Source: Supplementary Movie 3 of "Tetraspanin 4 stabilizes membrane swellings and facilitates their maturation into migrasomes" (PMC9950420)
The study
Migrasomes are micrometre-scale organelles that arise by local swelling of retraction fibres, the thin membrane tubes left behind by migrating cells. The authors use live-cell imaging and an artificial membrane-tube system to ask what the membrane protein tetraspanin 4 (TSPAN4) and membrane tension each do in migrasome formation.

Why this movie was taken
It is one half of a comparison between normal rat kidney (NRK) cells overexpressing TSPAN4 and wild-type NRK cells (filmed in a separate movie). The cells here stably express TSPAN4-GFP and were grown on fibronectin-coated glass. They were stained with the membrane dye FM4-64 (red), the only channel displayed, so the TSPAN4-GFP signal itself is not seen. Single panel, confocal, one frame every 5 min; the printed clock runs from 0 to 270 min. Scale bar 5 µm.

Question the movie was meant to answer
In cells overexpressing TSPAN4, do swellings and migrasomes appear on retraction fibres, how many, and what happens to each over time?

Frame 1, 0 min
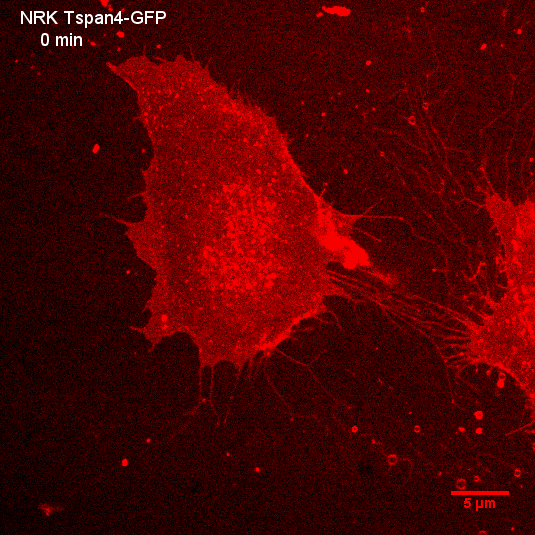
An NRK cell crawls by adhering to fibronectin, probably through integrins, and where its margin withdraws, the still-anchored membrane is drawn out into thin tubes, the retraction fibres. In earlier work on migrasomes, these tubes swell locally into micrometre-scale vesicles, enriched in tetraspanins and cholesterol, that can carry cell contents away. Bending a tube into a sphere costs energy that depends on membrane tension, and TSPAN4 is thought to gather in the swelling and stabilise it. This experiment raises TSPAN4 and follows whether swellings appear and last; because only FM4-64 is displayed, the movie reports membrane shape, not where TSPAN4 sits.

The central cell is spread, with a scalloped margin pinned at points, and FM4-64 also marks a cluster of puncta around its middle, probably endosomes that have taken up the dye. Several short fibres, some branched, already trail from one edge, so this side has probably begun to withdraw. They are mostly smooth, with only small bright spots at a branch point and near tips, too small to call migrasomes. Fibres also span the gap to the neighbouring cell, whose surroundings hold micrometre-sized rings of membrane, some on or near fibres: probably migrasomes from earlier migration. The central cell's own fibres therefore offer a nearly blank starting point.

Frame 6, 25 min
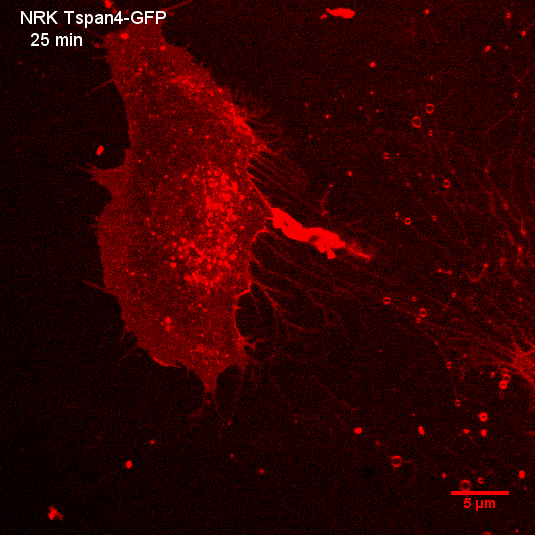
The central cell is now migrating away from its neighbour and laying down fresh retraction fibres. Its facing edge has pulled back about 6 to 7 µm, fastest in the last 10 min, while the opposite edge has advanced by less. The rear withdraws as concave arcs between pinned points, as expected if actomyosin contraction pulls against adhesions that have not yet released. A thick, dye-rich mass that lay against this edge stays behind, still tethered; it is too irregular to be a migrasome.

The neighbour retracts too, exposing more of its fibres, and swelling is under way there: small spots seen at the start have become rings about 0.5 to 1 µm across, and new rings have appeared along its fibres and those bridging the gap. So migrasomes are forming during the movie, not only left over from earlier migration. The central cell's youngest fibres remain smooth, suggesting that swelling lags behind fibre formation, perhaps while TSPAN4 gathers locally.

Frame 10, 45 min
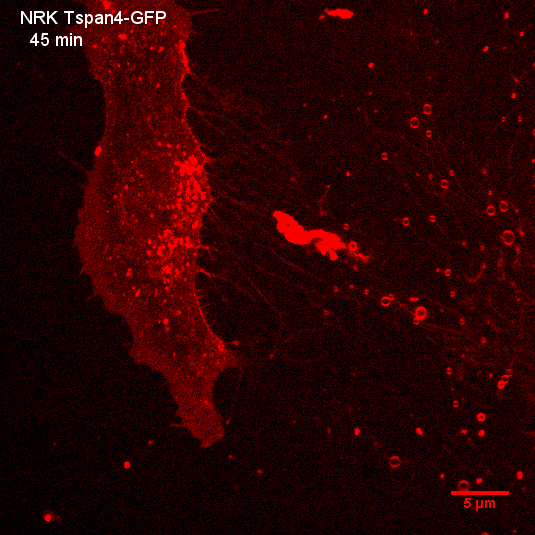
The central cell keeps moving away from its neighbour, hauling in its rear faster than it extends its front: the trailing edge withdraws about 5 µm while the opposite edge gains about 2 µm. The body narrows, its FM4-64-positive puncta end up against the rear, and a lobe pushes out at one end. Withdrawal draws the fibres longer, and the thick tether to the dye-rich mass thins early.

Swelling advances on older membrane. The neighbour has left the field, and along its abandoned fibres small spots have grown into rings, the largest just over 1 µm; an existing ring in the gap has also enlarged. Growth therefore continues without the cell body nearby, probably fed by membrane from the fibre. New beads now line fibres bridging the gap, and small rings appear beside the mass, while fibre near the central cell stays smooth. This supports a lag between fibre formation and swelling, consistent with slow TSPAN4 gathering or a later change in tension, which FM4-64 cannot distinguish.

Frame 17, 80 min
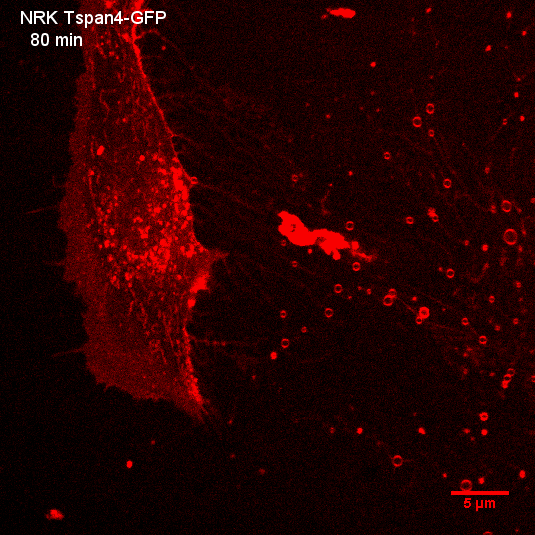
The central cell's own fibres now make migrasomes, so swelling has spread to membrane that was smooth at 25 min. Two beads appear within 5 to 10 min on its trailing fibres, and by 80 min about half a dozen rings, mostly 0.6 to 0.8 µm across, lie between its rear and the gap. A lag still fits. One ring sits right beside the retreating edge, where it could be a very young swelling or a small loop of the margin itself. At least two rings, one behind this cell and one toward the former neighbour, have become bright, filled spots, perhaps from added internal membrane or dye entering a leaky migrasome.

Most older rings persist at nearly constant size, as expected if TSPAN4 stabilises their curvature, though one or two small ones have lost their outline.

The cell has slowed and is turning: a broad lamella spreads about 4 µm beside the former lobe, while part of the rear pushes out again after about 70 min. Threadlike FM4-64-positive membranes appear inside. They could be tubular endosomes, or mitochondria reached by internalised dye.

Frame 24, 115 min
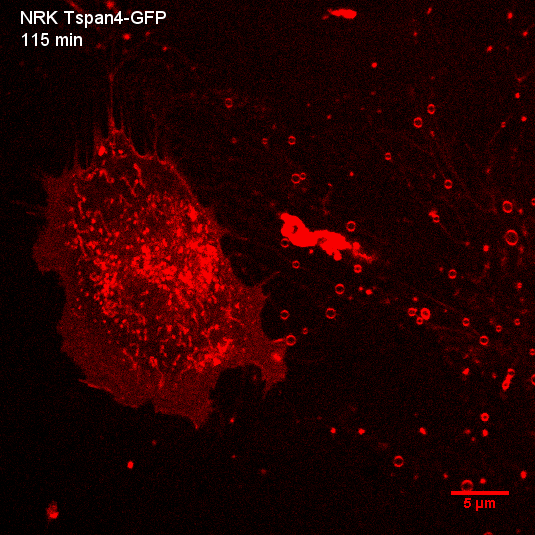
The cell turns, and part of its former rear becomes a front. The protrusion beside the cluster of dye-rich puncta, still small at 85 min, spreads into a broad lamella by 100 min, gains about 6 µm in all and touches the nearest migrasomes by about 105 min. The opposite margin also spreads by 2 to 3 µm, so this is a turn rather than a clean reversal. Meanwhile the long tail thins and withdraws more than 10 µm, mostly after 100 min, as if its adhesions had released under contraction. The FM4-64-positive puncta and threads redistribute through the widened body.

The tail leaves a fan of smooth new fibres, while about four new rings appear on the cell's older fibres, again fitting a lag. The ring beside the retreating edge moves with the margin and is gone by 100 min, so it may never have been a migrasome on a released fibre.

Most migrasomes keep their size even as fibres around them fade, but a few are lost. In the gap, a touching pair becomes a single ring at about 95 min, by fusion or loss of one; at 115 min that ring is gone and a slightly smaller one has appeared about 2 µm farther along the same fibre, so it may have slid or broken loose. The lamella now overlaps a bright spot; uptake is possible but not shown.

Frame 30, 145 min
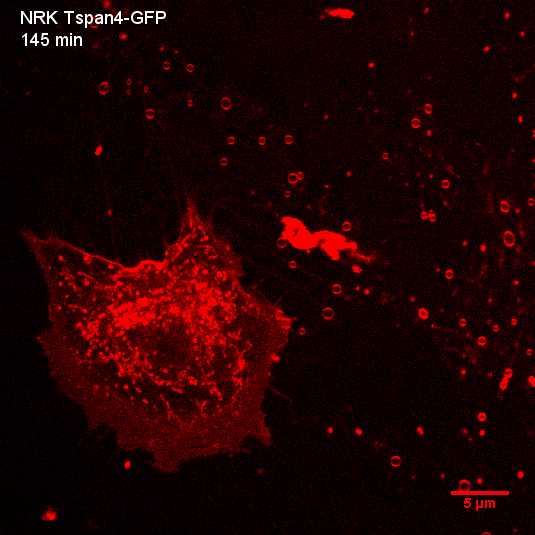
The cell now migrates steadily away from its old tail site. Its rear withdraws about 10 to 11 µm, while a broad lamella on the opposite side gains 4 to 5 µm. Two pinned corners hold back a concave, bright rear margin, consistent with contraction against persistent adhesions, and FM4-64-positive puncta and threads gather between this margin and a dark oval, probably the nucleus. The flank facing the old migrasomes mostly fills in its bays.

From about 125 min, about nine rings appear on membrane that was smooth or only spotted at 115 min, and one older ring enlarges to about 1 µm. Roughly half form where the tail itself lay until 100 to 115 min, the first of them only 15 to 25 min after being uncovered; the others form on fibres shed earlier. The youngest fibres beside the rear stay mostly smooth, so a lag holds, but its length varies.

A bright body at the tail tip is uncovered at 125 min. It lay on the substrate outside the cell at the start and the cell crept over it from about 35 min, so it shows that this cell can pass over an attached object and leave it in place.

Most older migrasomes persist, but in a cluster of three the two smaller rings vanish between 135 and 140 min, one after shifting about beside the others, leaving a single bright ring. The advancing lamella pushes one migrasome about 1.5 µm until it touches another, then reaches both, and their outlines become hard to separate; uptake remains unproven.

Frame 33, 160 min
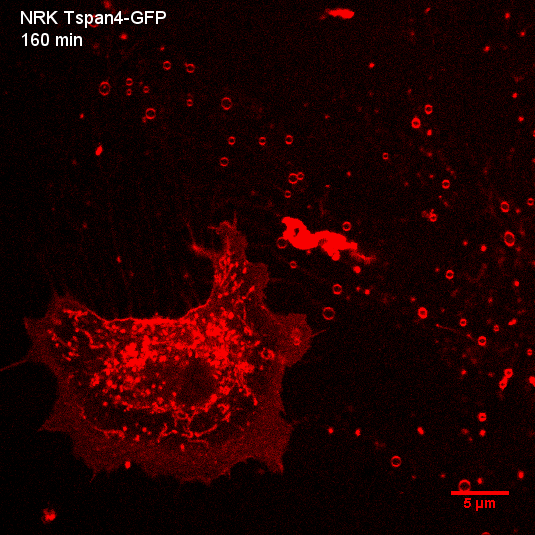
The cell keeps hauling in its rear while widening sideways into a crescent. The rear margin withdraws about 5 µm, but the middle of the opposite front gains only 1 to 2 µm; instead, lobes spread 2 to 4 µm toward both flanks. The bright concave margin still bows between trailing corners, one now drawn into a narrow arm containing aligned FM4-64-positive threads, so adhesions there probably still resist contraction.

This withdrawal leaves a row of nearly parallel fibres, smooth apart from a few spots. On the older tail fibres, two or three spots or faint rings become clear rings about 0.5 µm across, so swelling still favours older membrane. Most migrasomes elsewhere keep their size, although one of a close pair loses its outline and another ring looks more filled.

The flank lobe covers a migrasome that lay just outside it at 145 min. By 160 min a bright body lies within the lobe and a ring further inside the cell; either could be an engulfed migrasome, but simple overlap, a large endosome or a looped thread would look similar.

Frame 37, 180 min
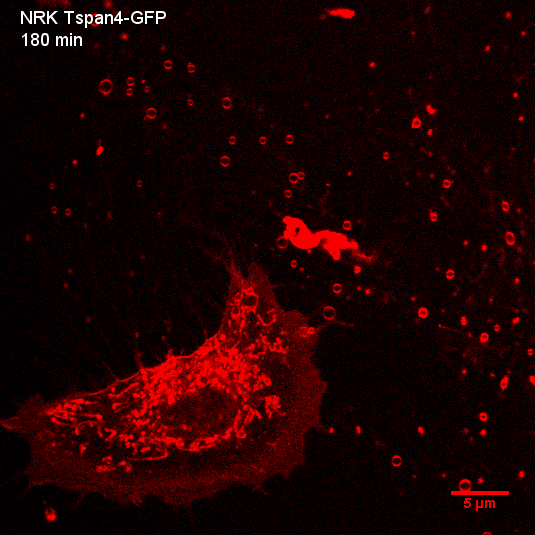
The cell sheds its trailing corners while spreading along the opposite margin. The corner farther from the dye-rich mass withdraws about 8 µm, mostly between 165 and 175 min, as expected when adhesions yield to contraction. The narrow arm shortens about 4 µm, leaving a tuft of fine fibres. The front gains about 2 µm and the flank near the mass about 3 µm. The FM4-64-positive threads lengthen and line up in the remaining corners, probably along microtubules; their long, curling and looped shapes now suit mitochondria at least as well as tubular endosomes.

At about 175 to 180 min, four small rings, 0.4 to 0.5 µm across, become clear on fibres exposed mainly between 115 and 145 min, which were then mostly smooth. Fibres released since 145 min carry only spots, so swelling again lags by tens of minutes.

Most migrasomes persist, but two or three older ones become filled spots. Inside the flank lobe one or two ring outlines stay visible near its edge from about 170 min, so migrasomes covered by the lamella may keep their shape under or over it. The ring seen deeper in the cell at 160 min cannot be followed, and a ring about 1 µm across in the arm is built from a looped thread or is a large endosome, so neither establishes uptake.

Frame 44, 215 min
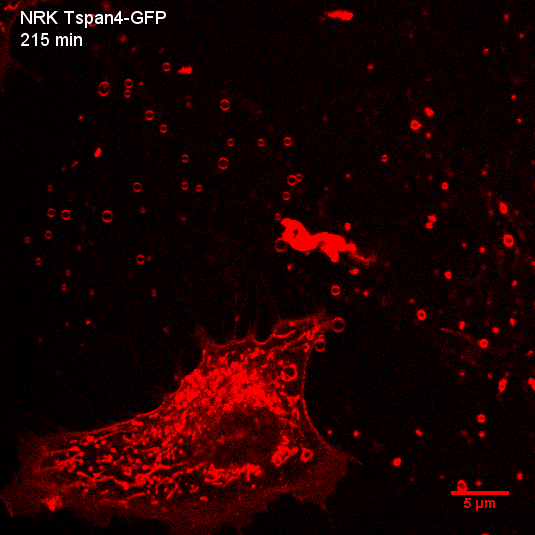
The fibres shed by the old tail now swell across most of their length, in a second burst of migrasome formation about as large as the one before 145 min. About ten rings, mostly 0.5 to 0.7 µm across, form or become clear where there were only spots or smooth membrane, most of them 45 to 80 min after the cell uncovered that membrane. One faint spot has become a ring nearly 1 µm across by about 200 min. Fibres freshly drawn from the shrinking arm stay smooth, so the lag holds.

The cell draws in this arm by about 5 µm and advances its opposite edge about 2 µm. From about 190 min its flank near the mass loses its lamella and bows inward between two corners, probably a contractile arc between adhesions. The withdrawing flank leaves a ring just outside it, perhaps the migrasome covered at 160 min, which would argue against uptake. Another migrasome beside the upper corner shifts about 1 µm, probably tugged by the cell.

Toward the former neighbour, many older migrasomes become filled spots and hollow rings there fall clearly in number, so survival does not guarantee a preserved hollow shape.

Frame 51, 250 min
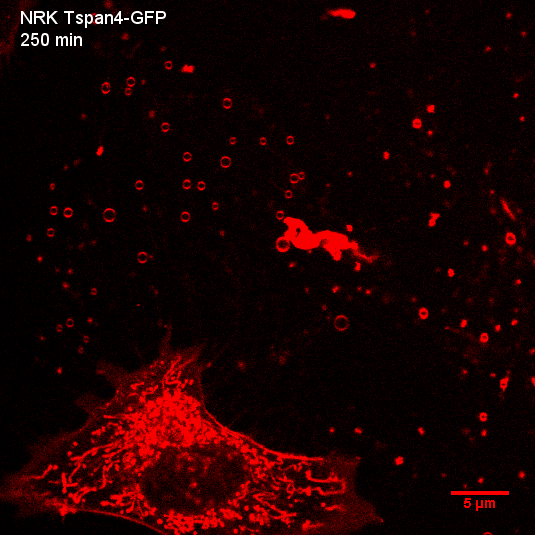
The cell pulls in its arm near the mass and moves away from the mass. The arm withdraws about 10 µm, mostly between 220 and 240 min, as expected once its adhesions yield to contraction. The probable nucleus shifts about 7 µm with the body and the crowded FM4-64-positive threads beside it, while one flank advances about 3 µm and a thin lamella spreads from the opposite side after 240 min.

The withdrawn arm leaves faint, mostly smooth fibres. By 240 to 245 min, small rings appear where there were only spots at 215 min, probably on fibres shed when the far corner withdrew around 170 min. A faint spot on older fibres becomes a ring by 225 min. Swelling therefore still lags release by tens of minutes, here more than an hour.

The outermost ring near the former arm stays put and enlarges slightly, so it is a substrate-attached migrasome. Its neighbour disappears as the arm withdraws, perhaps carried off with the cell. Most rings persist, but several, including one below the mass, become filled or faint spots, so TSPAN4 overexpression does not preserve every migrasome.

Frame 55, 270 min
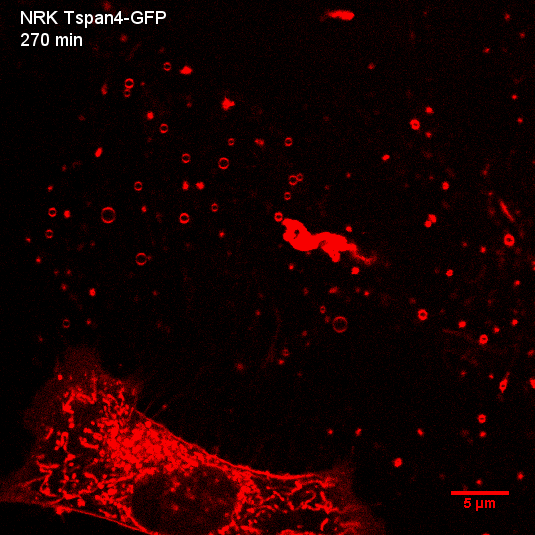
The old tail's fibres now lose more hollow migrasomes than they gain, as those toward the former neighbour already did earlier. Around the old tail, nearly 30 rings fall to roughly 20: some eight become filled or faint spots, mostly from 260 min, and the large ring against the mass vanishes by 260 min. In other work, mature migrasomes can rupture or become leaky [PMC9786993], so FM4-64 may be reaching internal membranes; collapse or light damage could look similar. Formation has not stopped: a spot near the isolated large ring becomes a small ring, and one tail migrasome grows from about 1.1 to 1.3 µm. Raised TSPAN4 therefore accompanies abundant, often hour-long swellings, but not permanent ones; its specific effect needs the wild-type comparison.

The cell sheds its last peak facing the tail, withdrawing about 5 µm, mostly after 260 min, and leaving short smooth fibres. A thin lamella spreads beside it, covering a persistent bright spot. Two small rings near its edge were already lost by 255 min, before it reached them, so uptake remains unproven.

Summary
A migrating NRK cell pulls its rear away from adhesions that have not yet released, drawing membrane into retraction fibres that later swell locally into migrasomes. At 0 min, the central cell's fibres were short and mostly smooth, while rings lay near its neighbour. By 25 to 45 min, swellings grew on the neighbour's fibres and across the gap. By 80 min, they lined the central cell's own fibres. The cell then turned, withdrew a long tail mainly between 100 and 145 min, and crossed the field. The tail's fibres were smooth at first, carried rings from about 125 min and swelled in two similar bursts, before 145 min and between 180 and 215 min. Fibres shed later repeated this lag. Many migrasomes lasted an hour or more, often after their fibres had faded from view. Loss followed the same order as formation: toward the former neighbour, hollow rings fell from roughly 25 at 60 min to about a dozen by 200 min, as many filled; around the old tail, loss exceeded formation only between 250 and 270 min.

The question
Yes: swellings and migrasomes form abundantly on retraction fibres of TSPAN4-overexpressing cells. Dozens of rings appeared, mostly 0.5 to 0.8 µm and some above 1 µm, with nearly 30 around the old tail before the final decline to roughly 20. Most rings that could be followed lasted over an hour at nearly constant size, a few grew, and others filled, faded or disappeared. Appearance and number are answered clearly by 80, 145 and 215 min. Fates are answered partly by 215 and 270 min, because small spots cannot always be followed and filling has several explanations. The movie alone cannot attribute number or stability to TSPAN4: that needs the wild-type movie, and TSPAN4 recruitment and tension were not displayed.

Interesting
Swelling lags fibre release, and this recurs on successive fibre sets. A clear ring typically follows 45 to 80 min after the cell uncovers the membrane, but the delay runs from about 15 min to two hours, so it is not a fixed clock. TSPAN4 gathering, a change in tension or slow membrane flow could set it. I am fairly sure of the lag, not its cause. Imaging TSPAN4-GFP with a tension probe, while altering fibre tension, would test this.

Nearby migrasomes meet opposite fates: between 215 and 270 min, one enlarges to about 1.3 µm while another, less than 4 µm away, becomes a filled spot. Individual leakiness or composition may differ. The divergence is clear; leakage is a guess. A lumenal marker and an impermeant dye, repeated at lower light dose, would separate leakage, collapse and photodamage.

FM4-64-positive puncta are joined from about 60 to 80 min by threadlike membranes, which fill the cell by 145 to 270 min. Their curling, looped shapes resemble mitochondria stained by internalised dye, but tubular endosomes remain possible. Similar threads appear late in the wild-type movie, so they probably reflect time in dye and not TSPAN4. The change is clear, the identity uncertain. Endosomal and mitochondrial markers, plus late dye addition, would test both.

